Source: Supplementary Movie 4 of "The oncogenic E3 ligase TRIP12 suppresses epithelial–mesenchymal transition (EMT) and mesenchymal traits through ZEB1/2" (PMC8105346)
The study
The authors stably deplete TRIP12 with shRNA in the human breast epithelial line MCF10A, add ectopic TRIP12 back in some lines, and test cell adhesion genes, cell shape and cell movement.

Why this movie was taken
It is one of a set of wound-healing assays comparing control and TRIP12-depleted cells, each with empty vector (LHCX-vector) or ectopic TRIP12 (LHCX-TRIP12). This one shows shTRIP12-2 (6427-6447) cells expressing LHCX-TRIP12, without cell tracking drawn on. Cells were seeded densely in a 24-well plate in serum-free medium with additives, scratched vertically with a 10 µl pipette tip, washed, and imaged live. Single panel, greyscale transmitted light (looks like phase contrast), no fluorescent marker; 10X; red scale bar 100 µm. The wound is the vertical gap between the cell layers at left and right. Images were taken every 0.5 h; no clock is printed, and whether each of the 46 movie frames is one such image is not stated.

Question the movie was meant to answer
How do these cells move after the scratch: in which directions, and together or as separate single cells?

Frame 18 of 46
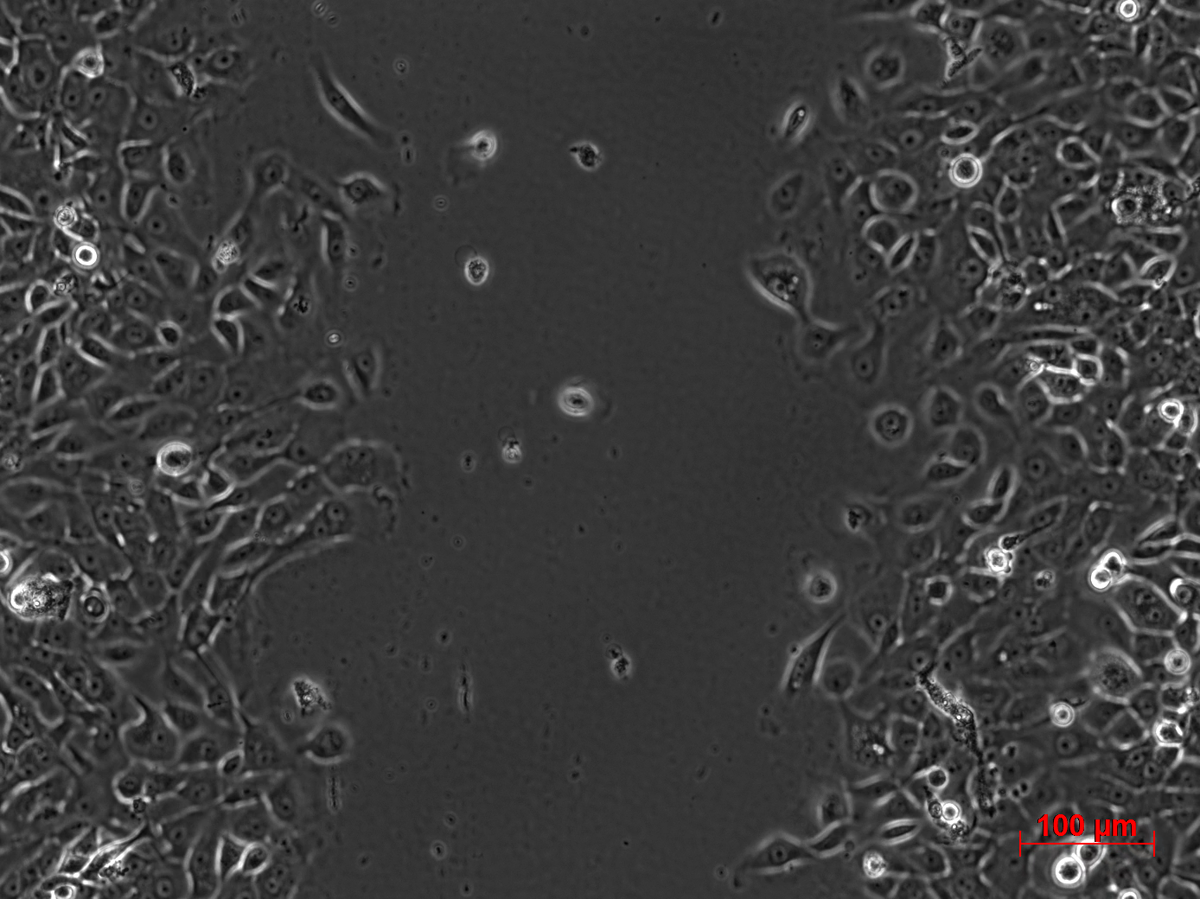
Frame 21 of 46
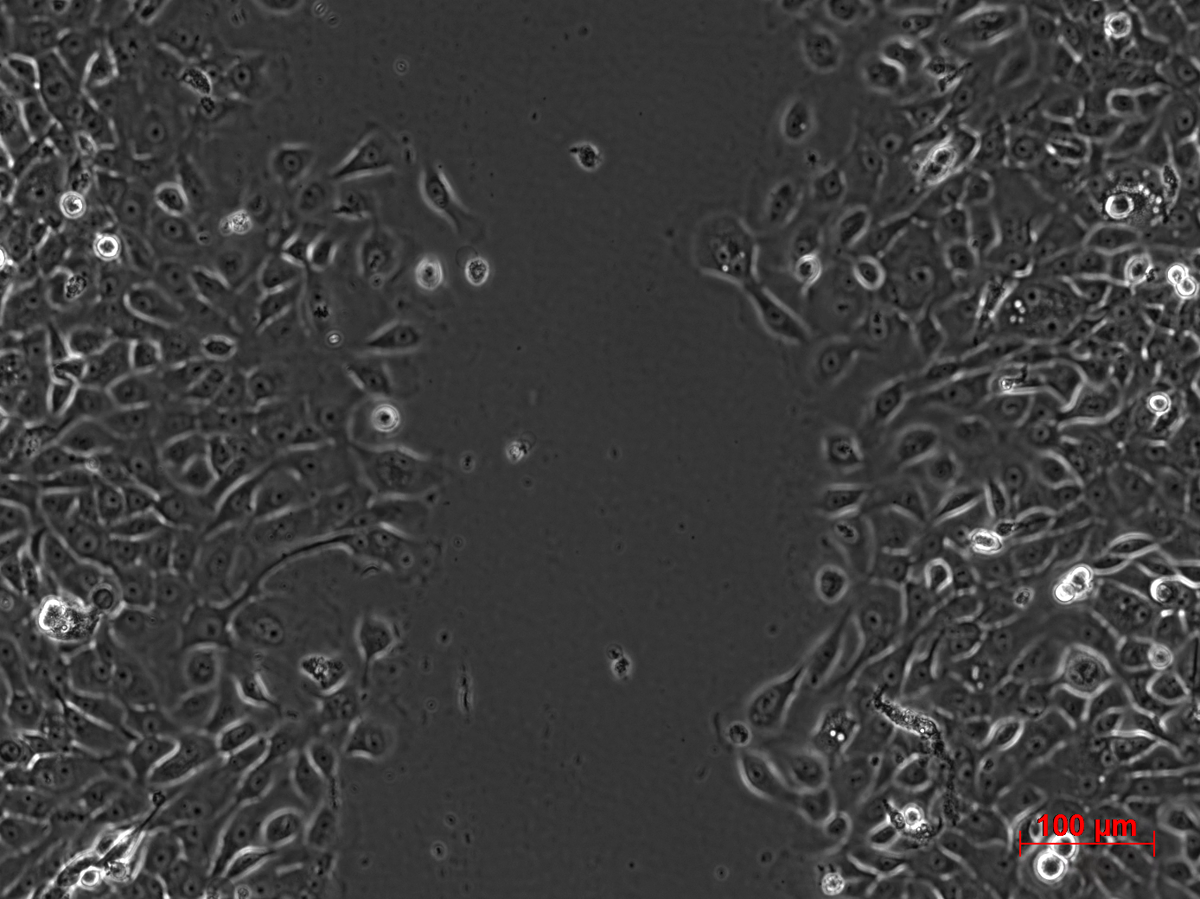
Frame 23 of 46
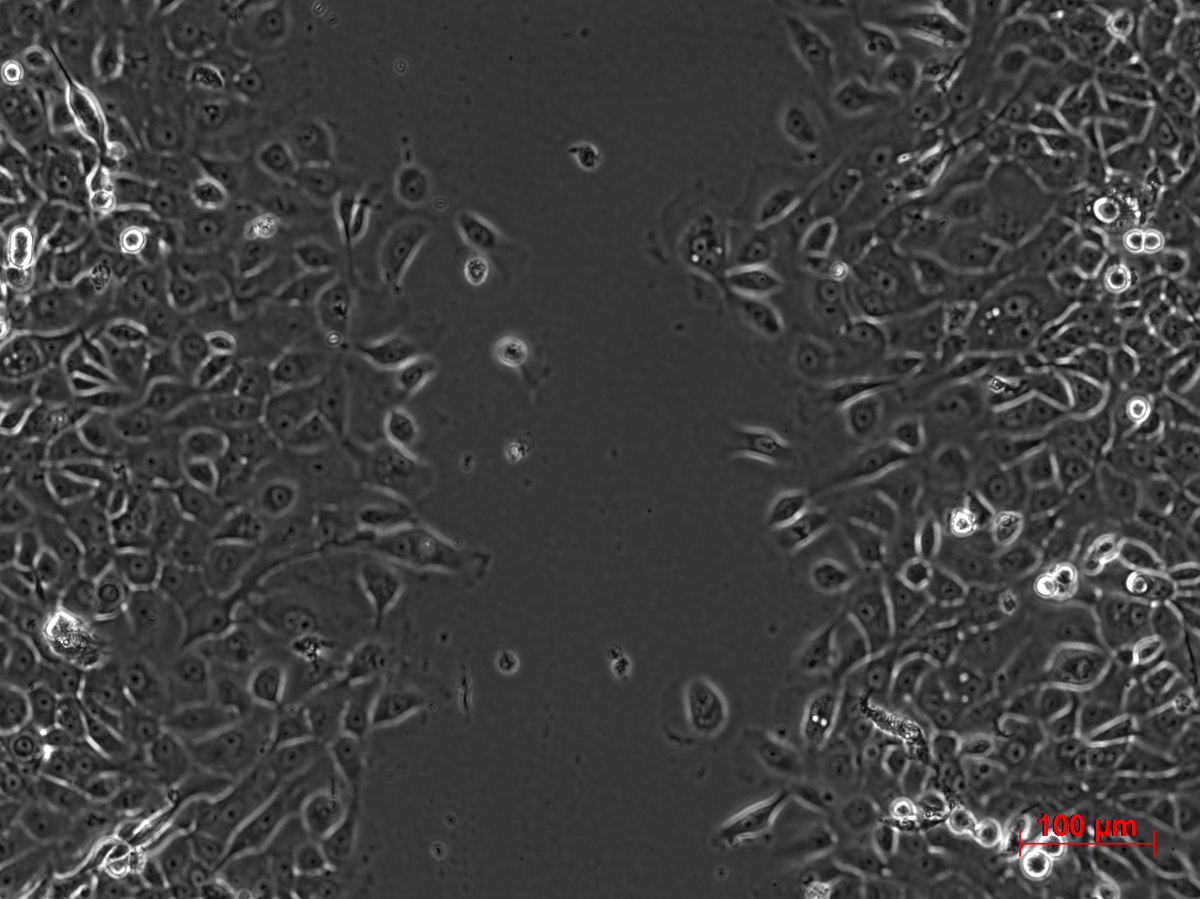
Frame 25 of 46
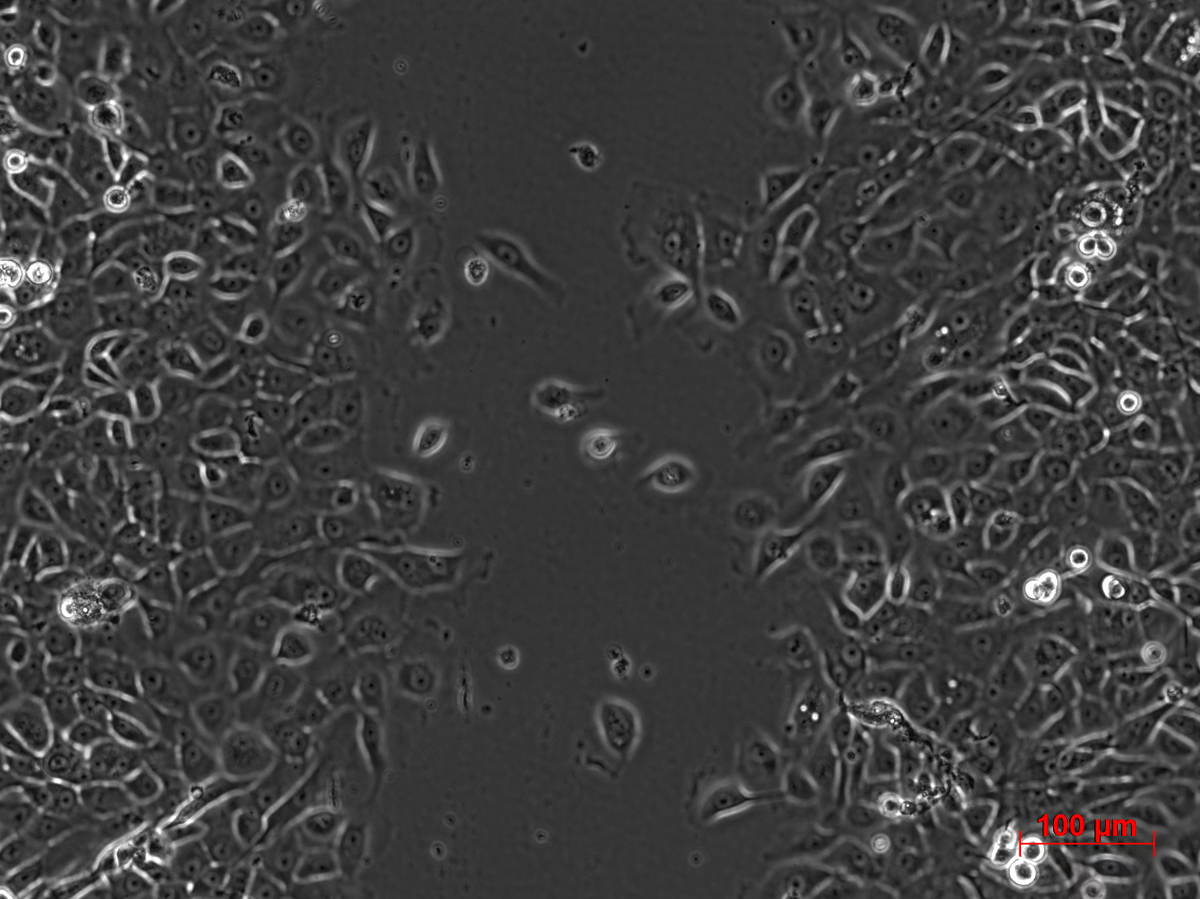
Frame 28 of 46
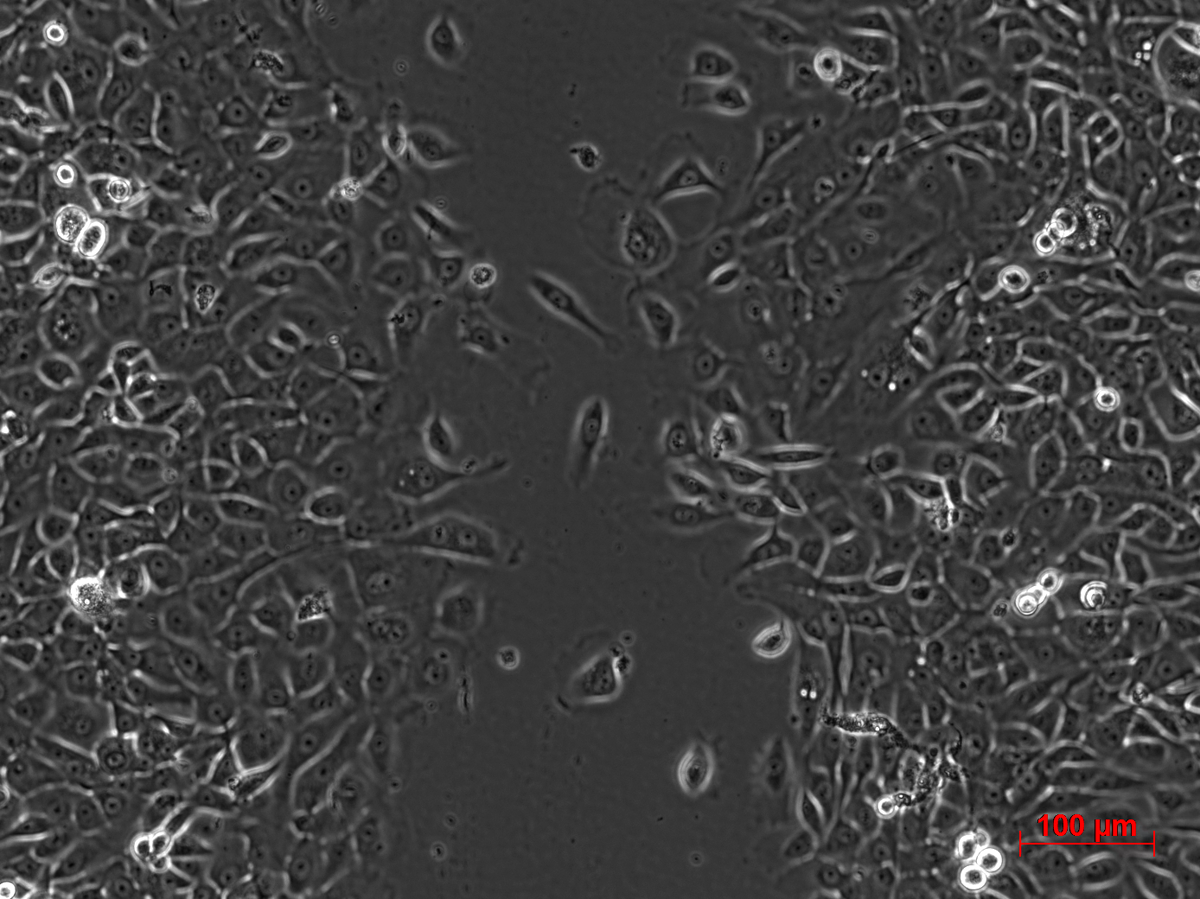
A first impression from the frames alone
Possible cell-in-cell event: a refractile body with a crescent rim breaks down inside what becomes a large flat cell. Seen: from about frame 17 to 29 a bright, sharply bounded body shows a crescent rim around an inner body. Around frame 30 it turns granular and loses brightness. From about frames 35-38 the granular remnant lies centrally inside a wide, smooth outline, like cargo in a host cell, and it stays there as the sheet flows. Known: MCF10A cells can undergo entosis, in which a live cell is internalised and often degraded in a vacuole, and weakened matrix attachment favours it. Inference: weakly attached rounded cells in this line may be removed by neighbours. The notes treat these bodies only as passengers. Engulfment of an already dead cell, or a corpse lying on top of a flat cell, fits almost as well.

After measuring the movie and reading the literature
A breast cell apparently digested inside its neighbour
In a healing sheet of breast epithelial cells, one round body appears to sit inside a neighbouring cell, break down abruptly and remain there as granular debris; one looser match in a control-line movie gives no reason to link it to the gene studied.

The tests that would settle this finding cannot be run here: there is no z-stack or membrane marker to prove enclosure, no view of entry, and no marker of life or death. What remains is one event, body A, among 21 hand-picked bodies followed in four movies.

The first reader's description holds, with two corrections. The enclosing cell does not first appear at frames 35-38. Body A enters from the right edge at about frame 15 with a bright crescent round a darker disc, and by frames 21-23 it shares an outline with a nucleus. Nor does the remnant simply fade: brightness partly recovers at frames 31-34, is lowest at frame 38, and a granular body about 13 µm wide is back by frame 46.

The crescent is lost between frames 29 and 30 (saturated pixels 12.9% to 4.4%). Debris stays beside the nucleus while the host spreads and later narrows. Body and nucleus average 16.1 ± 3.6 µm apart over 125 µm of travel, but the range is 2.5-fold, the tracker failed in frames 31-35, and no on-top body was measured for comparison. A loose-looking cluster moves with the sheet too. The shared outline and host shape change favour enclosure; a corpse on top remains possible.

The event resembles entosis, in which one cell enters another and is usually digested. Adherent MCF7 and A431 sheets show the same order and similar timing, and MCF10A inner cells are known to die and degrade in acidifying vacuoles. Uptake of an already dead cell fits nearly as well, because entry lies outside the field.

The suggested cause, weak attachment in this line, is untested. A control-line movie holds a partial match: a round cell with an inner disc in a dark collar turns granular at frame 28 and persists to 45, but no separate host nucleus was identified. The other two lines gave no convincing case among nine bodies followed. With one field each and picking by eye, neither presence nor absence speaks to TRIP12. A second body in the main movie only swells beside a foamy cell.

The paper does not report cell-in-cell structures in the passages and figures opened; it scores gene expression, single-cell dislodgement, velocity and anoikis. The finding is best read as one likely instance of a known process in a known cell line. Two-colour mixing with confocal stacks, following bodies from before entry, would decide.

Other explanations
1) Engulfment of an already dead cell (efferocytosis), about 35%. For: rounded bodies and debris are abundant in all four conditions; the body is refractile from its first view, and entry is never seen. Against: a smooth disc lasts about 14 frames before abrupt breakdown; a slowly degrading corpse could do this too.
2) Corpse lying on or wedged between flat cells, about 20%. For: no z-information; the sheet also carries loose bodies; distance to the nucleus varies 9.3-23.2 µm. Against: it stays on the same side of one nucleus in the same outline while the host changes shape.
3) Fluid vacuole or swollen endosome without an inner cell, about 3% for body A (granular lobed contents); more plausible for body B, which only swells beside a foamy cell.
4) Mitotic rounding of the host or a neighbour, about 1%: no division follows and the body keeps its identity for over 25 frames.
5) Imaging artefact, about 1%.

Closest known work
Nearest: PMC5624876 (opened). Entosis in adherent A431 and MCF7 monolayers by phase contrast, electron microscopy and time-lapse; 1.5-2% of cells; 9 of 13 traced inner cells degraded, 4 exited. Same: vacuole, displaced nucleus, breakdown, host flattening around debris, hour-scale timing. Differs: tumour lines, no wound, enclosure proved.
PMC7822940 (opened): MCF10A inner cells die and degrade in acidifying entotic vacuoles; also apoptotic inner-cell death. Same line and degradation course; differs in pH reporters and no wound sheet.
PMC5505699 (opened): mitosis-driven entosis in adherent 16HBE and MCF7 after Cdc42 loss; adherent normal cells can be hosts. Differs: lines and mechanism; no entry was seen here.
PMC3022573 (not opened, opening seen): mammary epithelial efferocytosis, relevant to the dead-cell rival.
PMC10907354 (not opened, opening seen): review giving crescent host nucleus and large vacuole as entosis marks.
Left as new: only the setting, one likely example in a migrating MCF10A wound sheet.

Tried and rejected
Co-travel as proof of enclosure: rejected, the bright cluster moves with the sheet too. Nucleus-body distance as a test: kept only as description, since tracking jumped at 22-23, failed in 31-35, and had no on-top comparison. Body B size in frames 25-31: merged with a passing doublet. A round structure near (195,465), frames 16-26, looks like ordinary neighbouring cells, probably division products. A body near (105,600) has concentric rings and a dark disc in frames 16-28 and looks like debris by frame 30: possible extra case, not counted. The control-movie body as a full repeat: downgraded to partial, no separate host nucleus identified. Movie 8 as a replicate: same field. Entry was looked for and not seen: body A and the control body both come in from the frame edge.

